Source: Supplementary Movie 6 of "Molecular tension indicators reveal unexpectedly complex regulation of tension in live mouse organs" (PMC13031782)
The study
The authors build single-fluorophore tension sensors that do not rely on FRET, insert them into αActinin or αCatenin, and make knock-in mice expressing them, to look at mechanical load on these proteins in cells and tissues.

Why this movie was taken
It is part of testing the αActinin indicator in heart muscle cells. A living cardiomyocyte isolated from an αActinin tension indicator mouse is filmed by superresolution (SRRF) spinning-disk microscopy, with blebbistatin, a myosin II inhibitor, added. This is a single-panel, magnified view of a small region of one cell; the striped structures are z-discs. Green is the tension sensor (circularly permuted EGFP with an elastic linker), designed to dim as tension on αActinin rises; red is mCherry on the same protein, which reports its amount. The two are merged. One frame per min, played at 8 frames per s; no clock is printed and the moment of drug addition is not marked. Scale bar 2 µm.

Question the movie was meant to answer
Does the indicator's colour along the z-discs respond to myosin inhibition, and if so how, when and where?

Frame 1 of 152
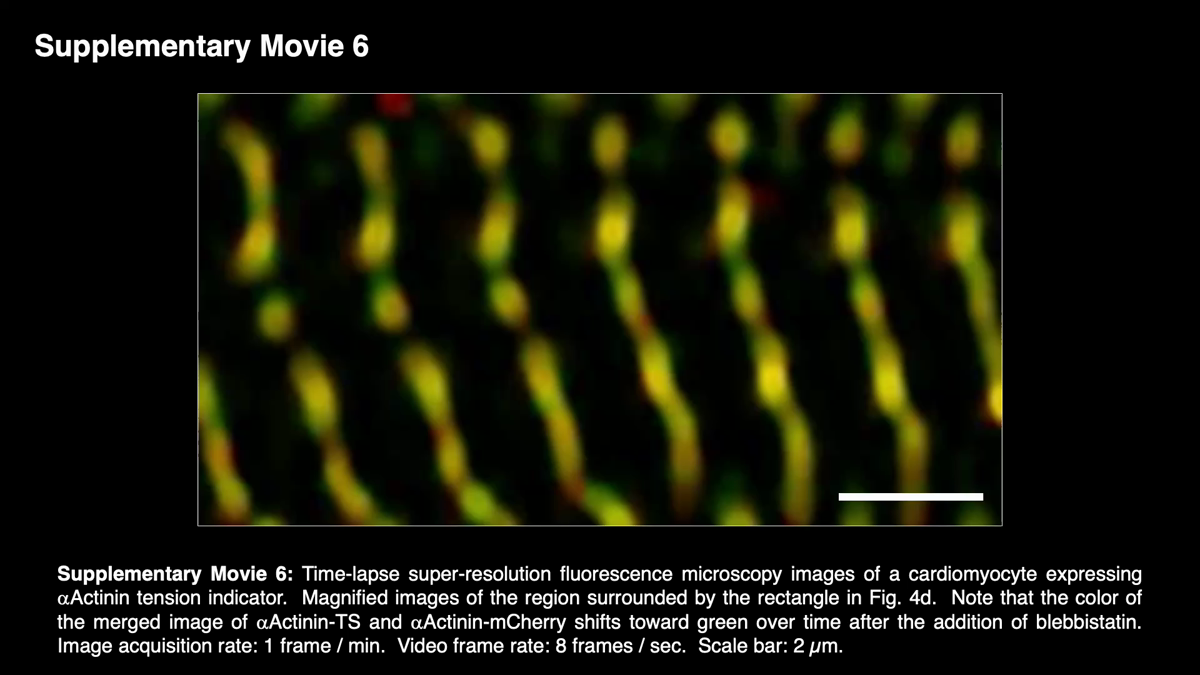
The z-discs of this cardiomyocyte anchor the ends of its sarcomeres. At each one, αActinin cross-links the barbed ends of actin filaments from the two neighbouring sarcomeres. Myosin II in the thick filaments between z-discs can pull these filaments inward from both sides, so αActinin should carry any active load, along with passive load borne by titin. Blebbistatin holds myosin in a weakly actin-binding state, removing active force without dismantling the lattice. The experiment asks whether αActinin is then unloaded: if so, the tension sensor should brighten relative to mCherry, which tracks protein amount. In a protocol by the same group, isolated heart cells are imaged throughout in BDM, which also suppresses contraction (PMC13652716). If that was done here, the starting active load is probably already low, and only what remains can be relieved.

For now the lattice is intact and in register. αActinin is concentrated in about seven successive z-discs, spaced roughly 1.6 µm apart against the scale bar. That is short for a resting heart sarcomere (about 1.8 µm at rest in guinea-pig myocytes, PMC9013801), so the cell may be partly shortened, as an isolated cell without external stretch could be. Each z-disc is broken into beads, probably individual myofibrils lying side by side, and its slant suggests that neighbouring myofibrils are slightly offset.

Sensor and mCherry overlap at comparable display levels along most z-discs, with small patches favouring one or the other. This is the baseline ratio; one merged frame cannot give absolute tension, and the patches could reflect uneven load or reconstruction noise.

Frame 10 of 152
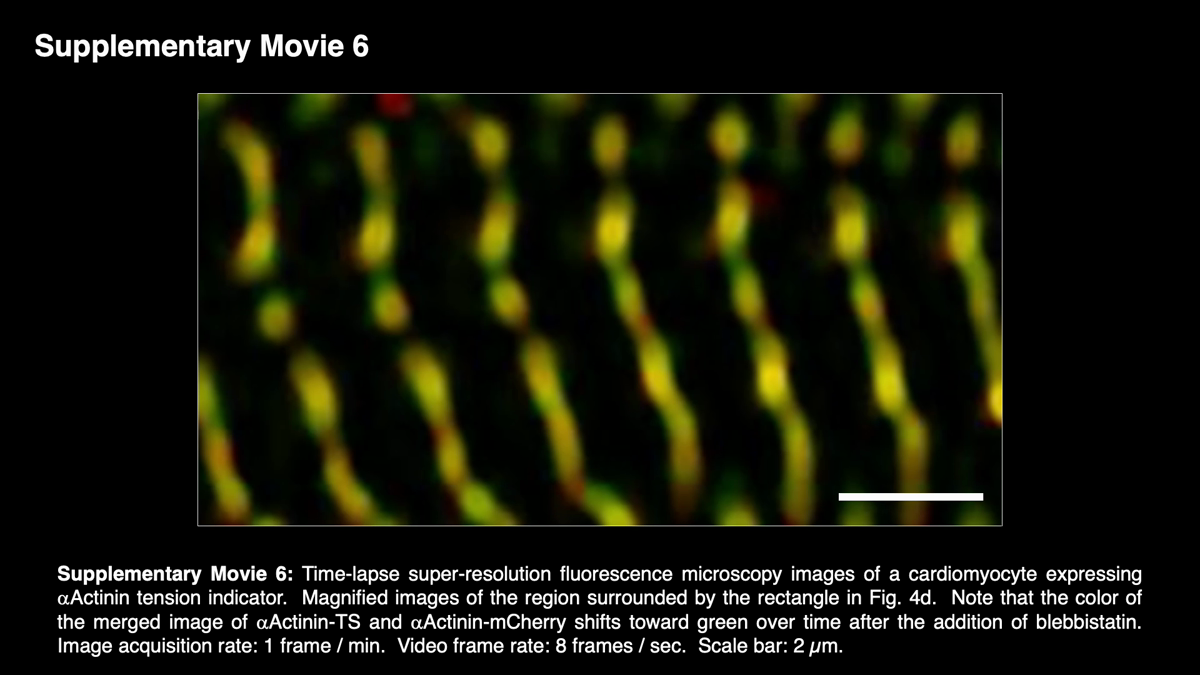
The z-discs show no visible response yet: αActinin keeps the same sensor-to-mCherry balance, and the sarcomeres keep the same spacing and alignment. Any differences are no larger than the flicker between neighbouring frames. So there is no sign here that αActinin has been unloaded, or that the myofibrils have lengthened as active force falls. Either blebbistatin has not been added, or it has not yet lowered tension enough to shift the sensor. The drug must enter the cell and bind myosin heads packed in the thick filaments, so a lag would be plausible.

The small patches favouring sensor or mCherry stay at the same places along the z-discs. This would argue against random reconstruction noise if these are independent acquisitions, but the file may repeat the same one, so neither that nor a nine-minute delay can be assumed. The stretch serves as a baseline for later ratio changes.

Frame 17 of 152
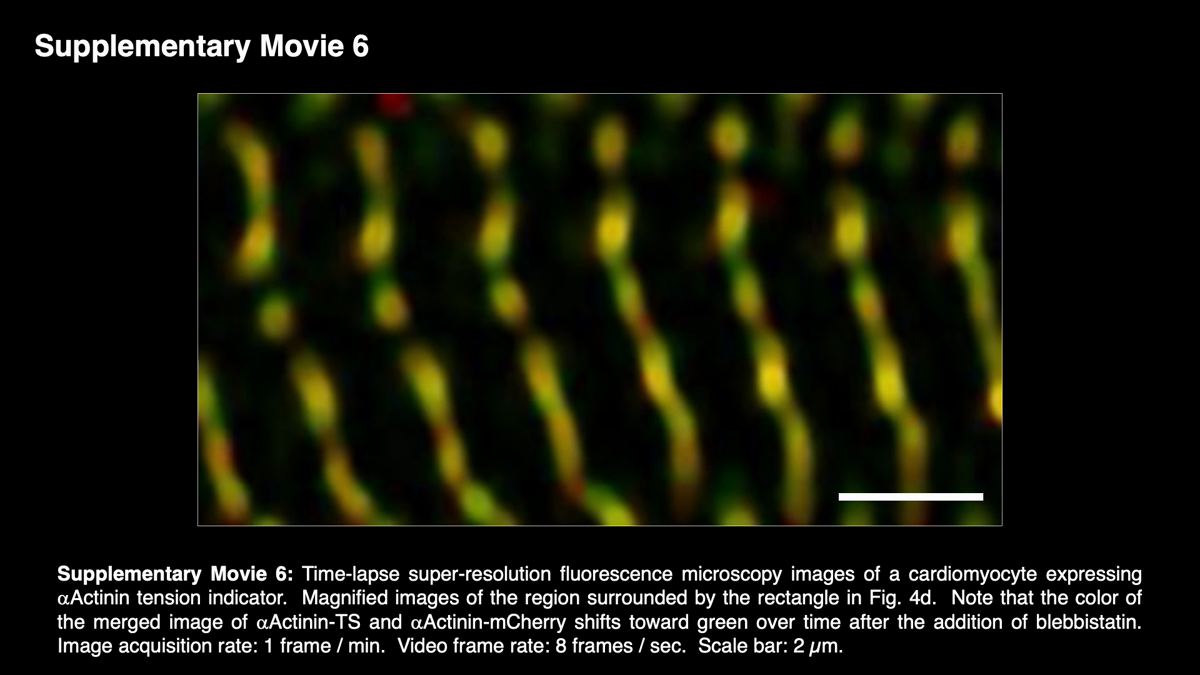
The αActinin lattice has been sampled afresh and has not visibly responded. At frame 17, after a long run of matching frames, the beads change slightly in brightness and balance while staying exactly where they were. Sensor and mCherry both look a little dimmer, by nearly the same proportion, so their ratio along the z-discs falls by only one or two percent. A real change of load on αActinin should move the sensor without mCherry, so this looks like a difference between acquisitions, such as slight focus change or bleaching, more than a change in tension.

Sarcomere spacing and the offsets between neighbouring myofibrils are unchanged, so the cell is neither shortening further nor relengthening.

The abrupt change shows that the frames up to 16 held a single acquisition. They say nothing about how steady αActinin's load was, and should not be counted as minutes of drug resistance or as a lag in blebbistatin action. This second view gives a first idea of the noise that a drug response must exceed.

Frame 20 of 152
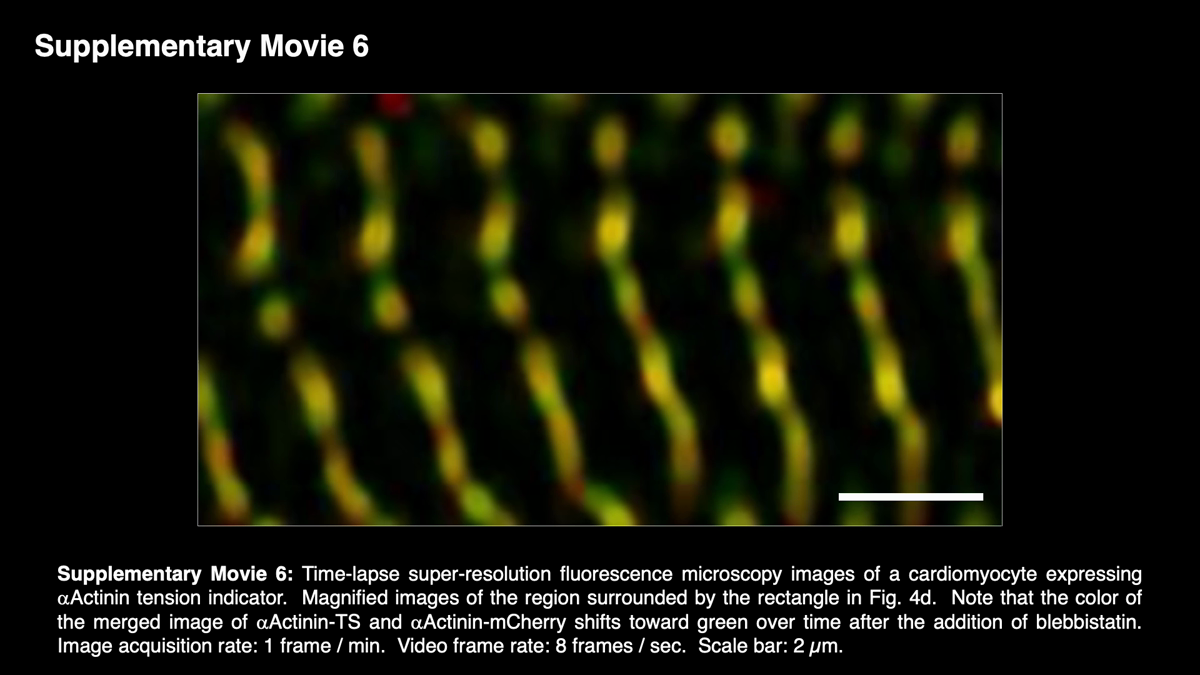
The αActinin lattice shows no visible response over this interval. The sensor-to-mCherry balance, the sarcomere spacing and the offsets between neighbouring myofibrils all match the view that arrived at frame 17. There is therefore still no sign that αActinin is being unloaded or that the sarcomeres are relengthening, and the sensor brightening relative to mCherry that the movie's legend describes after blebbistatin has not begun.

The individual beads and the sensor- or mCherry-rich patches are identical from frame 17 to 20, which fits one held acquisition better than a cell sampled each minute. The stillness is therefore not evidence of sustained tension or of slow drug action, and the baseline remains as described.

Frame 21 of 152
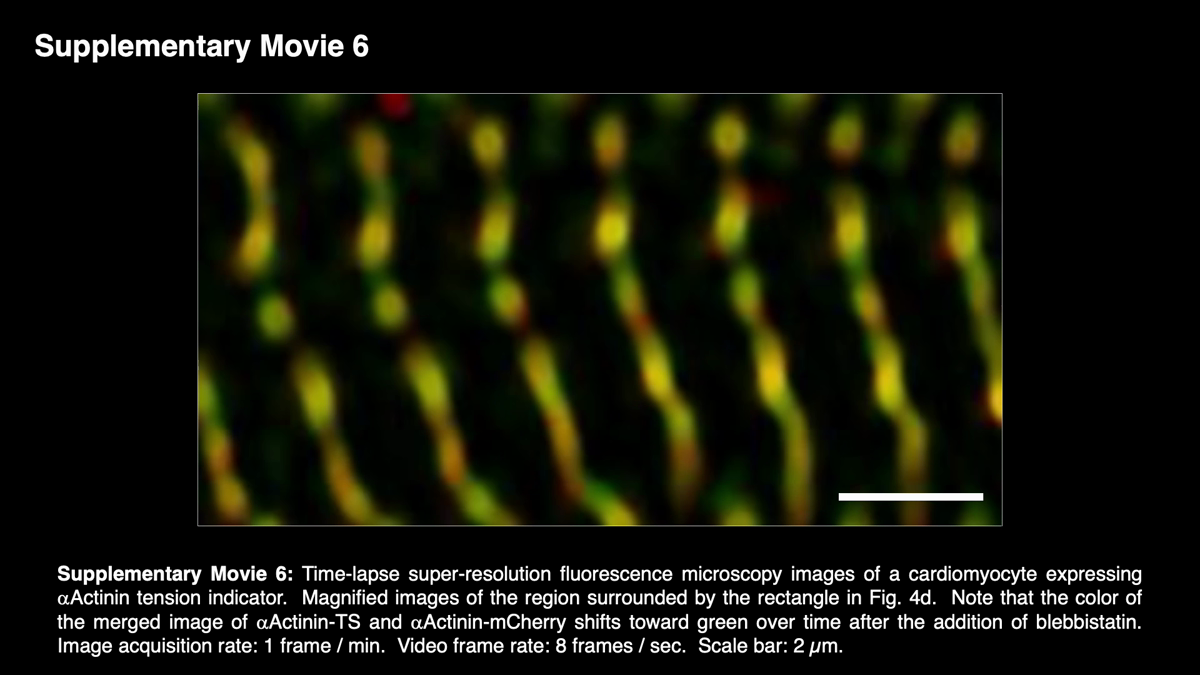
The z-disc lattice stays mechanically steady in another fresh sample of the living cell. Beads of αActinin along several z-discs change slightly in outline, brightness and sensor-to-mCherry balance. The changes have no common direction: about as much of the z-disc length moves toward the sensor as toward mCherry. In one z-disc a mid-length bead gains sensor relative to mCherry, while in the next an upper bead shifts toward mCherry. General unloading of αActinin should favour the sensor broadly, so this mixture more likely reflects reconstruction noise between acquisitions, although small local load fluctuations cannot be excluded.

Sarcomere spacing and myofibril offsets are unchanged, so the cell has not measurably relengthened, though force could fall without much length change.

This view follows the one at frame 17 after four frames, which suggests that acquisitions are being held and that movie frames cannot be counted as minutes. With no net shift in either step, the baseline balance is steady to within a few percent on average, even though single beads vary more.

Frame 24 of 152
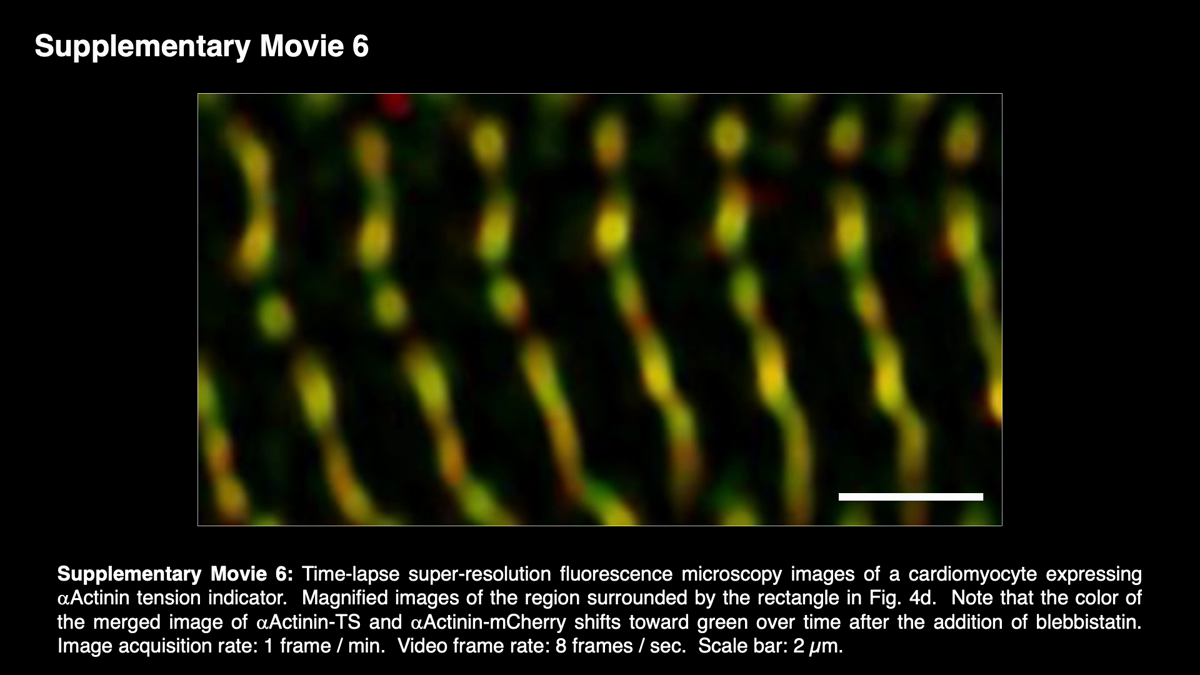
The αActinin lattice shows no visible change over this interval. Along the z-discs, the sensor-to-mCherry balance, the bead outlines and the sarcomere spacing all match the view that first appeared at frame 21. Nothing here suggests that blebbistatin has begun to unload αActinin, or that the sarcomeres are relengthening as cross-bridge force falls.

The small bead-by-bead differences that arrived at frame 21 have neither grown nor reversed. That would be unusual for beads sampled afresh each time, so this acquisition is being held on screen as the earlier ones were. The stillness therefore says nothing about how steady the load is, and these frames should not be counted as further minutes of drug exposure. With three distinct views so far, the noise estimate rests on two comparisons, and the mixed shifts at frame 21 cannot yet be separated from a very small early response.

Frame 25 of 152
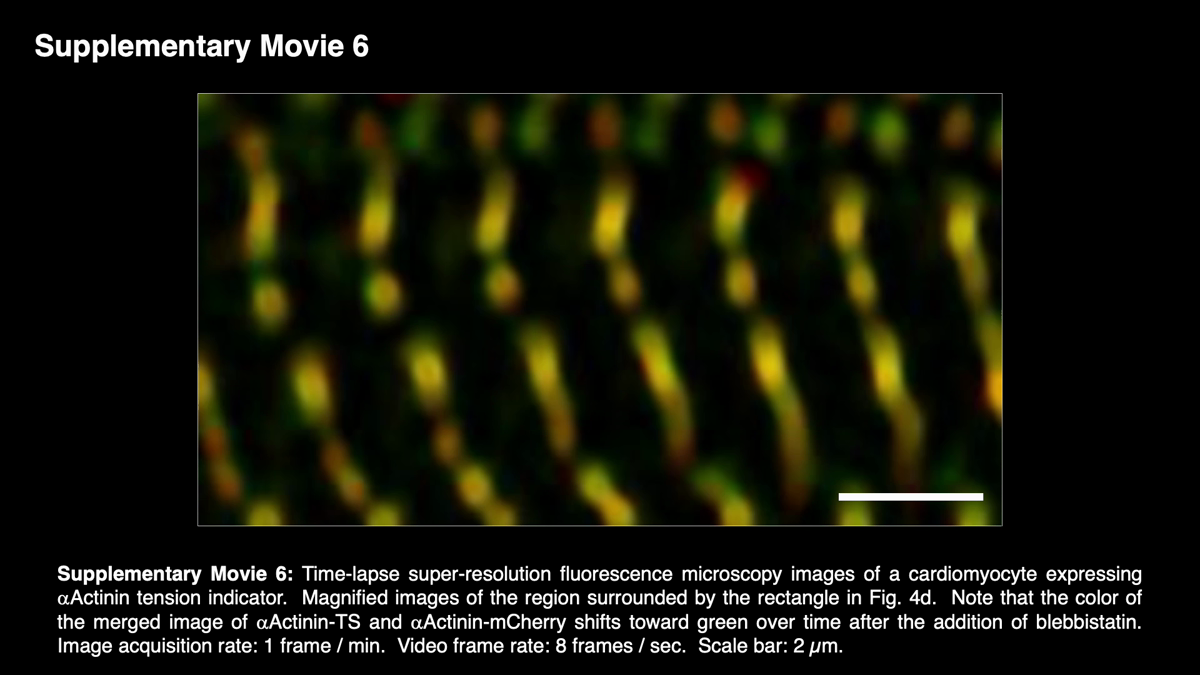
ΑActinin's balance shifts broadly toward mCherry as the myofibrils move relative to the imaged slice, the opposite of what unloading should give. Along most z-discs the sensor loses ground to mCherry by about 6–8%, beyond the earlier differences between views, and the same drop runs through the whole cell (Supplementary Movie 5). Taken literally it would mean more load on αActinin. However, the beads also sit about 0.15 µm further along the z-disc axis, and stretches that looked continuous now separate into beads. A row of out-of-register, sensor-rich αActinin puncta, displaced by nearly half a sarcomere, has become prominent between the uppermost beads, probably from a neighbouring myofibril. Sideways drift alone would not explain that row, so the cell has probably also tilted or changed focus, and a focus change can dim one channel more than the other.

Drug delivery could cause such a disturbance: the same group's protocol exchanges half the medium on the microscope and warns of focus drift and positional shift (PMC13652716). Nothing marks the moment here, so blebbistatin arriving just before this view is a guess.

Sarcomere spacing is still about 1.6 µm, so there is no sign of relengthening, and αActinin unloading is not evident.

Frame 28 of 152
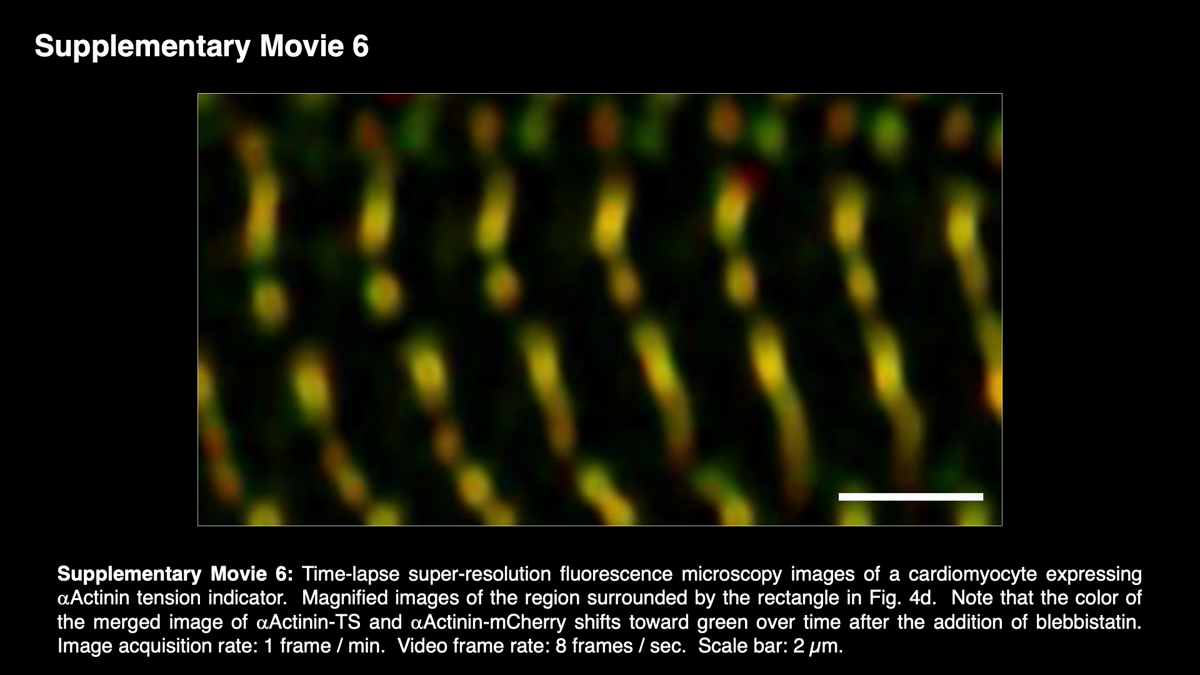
The αActinin lattice shows no further response. Sensor-to-mCherry balance, sarcomere spacing and the offsets between myofibrils all match the view that appeared at frame 25, down to the out-of-register puncta and the small mCherry-rich spot at the tip of one z-disc. Nothing yet indicates that αActinin is being unloaded or that the sarcomeres are relengthening.

A living cell that had just shifted would probably show at least some bead-level variation if sampled again, so this looks like one held acquisition and says nothing about whether the cell has settled or its load is steady. The previous view also lasted about four frames (21 to 24), so each one-minute acquisition probably occupies about four movie frames. If so, only about two minutes of cell time separate the last baseline view at frame 20 from this one, and a lag in blebbistatin action still cannot be measured.

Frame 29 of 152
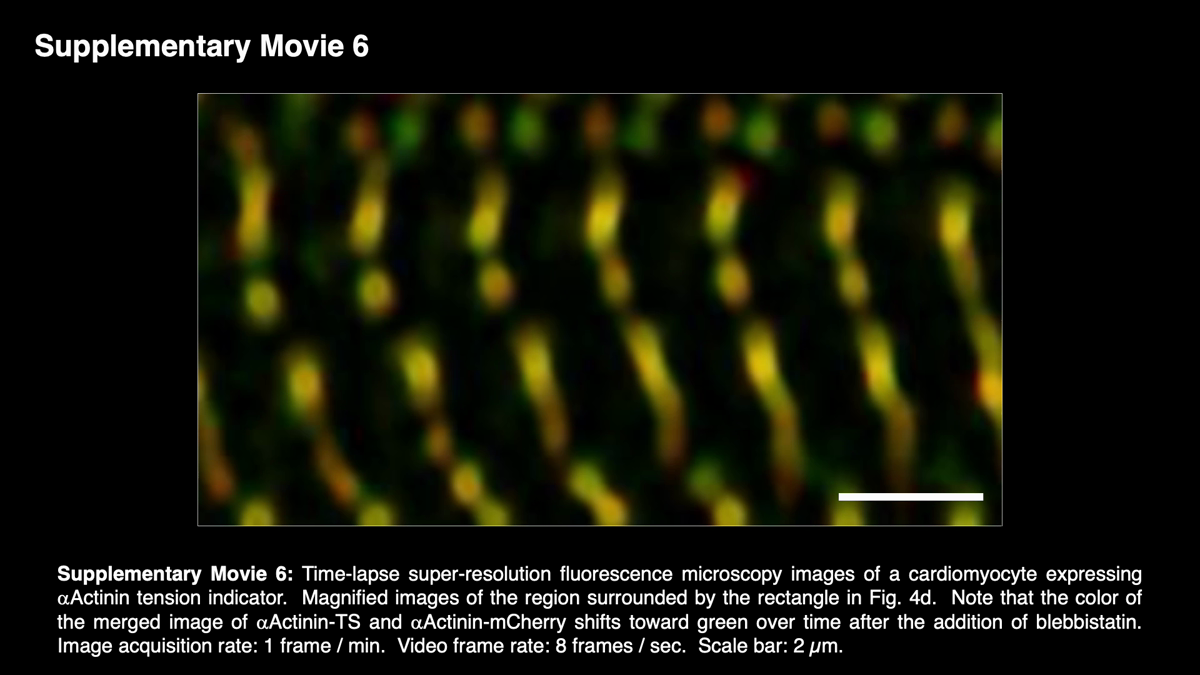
The myofibrils slide as a unit along their own long axis, by about 0.1 µm, without any measurable change in sarcomere length. All seven z-discs move by nearly the same amount and their spacing stays near 1.6 µm, so this stretch is neither relengthening nor contracting. In the whole-cell view (Supplementary Movie 5) both ends of the cell slide the same way by almost the same distance. That fits drift of the cell or stage, perhaps while the dish settles, and leaves little room for sarcomeres elsewhere lengthening and pushing this segment along.

The out-of-register αActinin puncta travel with the lattice, so they are probably real structures, and much the same material has stayed in focus. That makes this a cleaner ratio comparison than the last one. Individual beads still shift both ways, some toward the sensor and some toward mCherry, and the net gain of sensor is only about one percent. αActinin therefore keeps the mCherry-leaning balance it took at frame 25, and broad unloading is not evident.

A new view arriving at frame 29, after those at 17, 21 and 25, supports four movie frames per acquisition, probably one minute each.

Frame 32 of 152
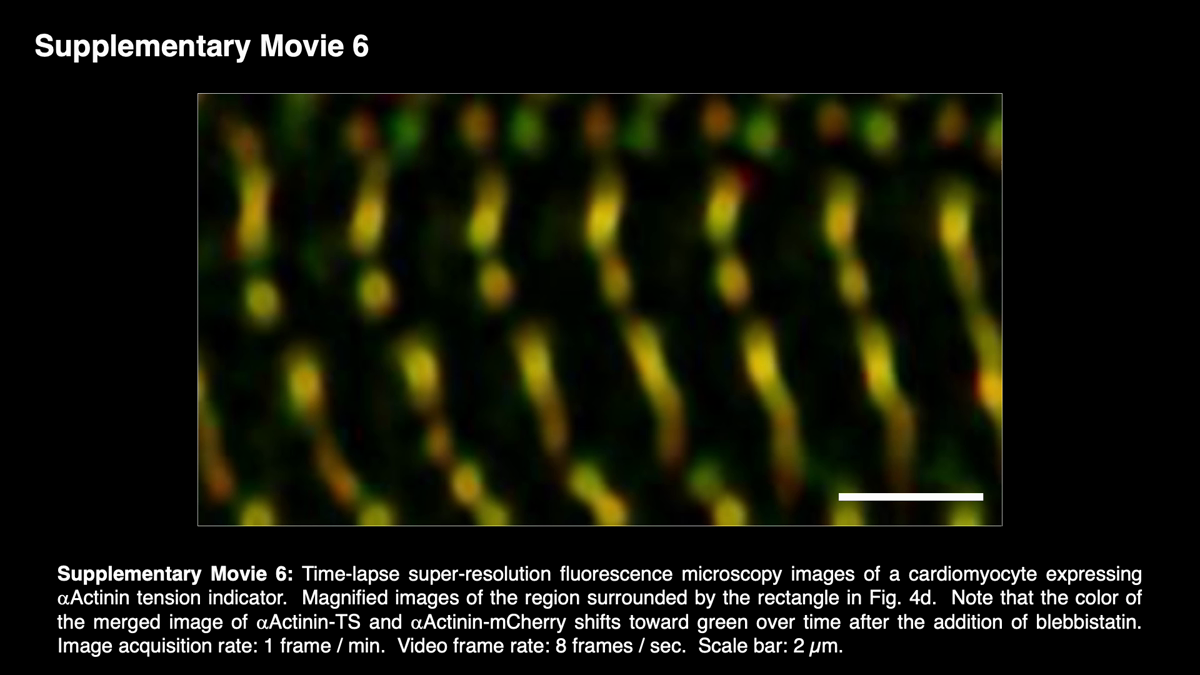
The αActinin lattice shows no further response. The sensor-to-mCherry balance, the roughly 1.6 µm sarcomere spacing and the out-of-register puncta all match the view that arrived at frame 29, down to the mCherry-rich spot at the tip of one z-disc. Nothing yet indicates that αActinin is being unloaded, or that the myofibrils are still sliding after their last small shift.

This fourth run of four matching frames strengthens the reading of one acquisition per four movie frames, so the interval adds no new sample of the cell and cannot show that its load is steady. On that count about four minutes of cell time separate the opening view from this one, and only about one minute has passed since the disturbance at frame 25. If blebbistatin was delivered then, so short a time would be compatible with drug still entering the cell and reaching myosin heads, but the unmarked addition leaves that a guess.

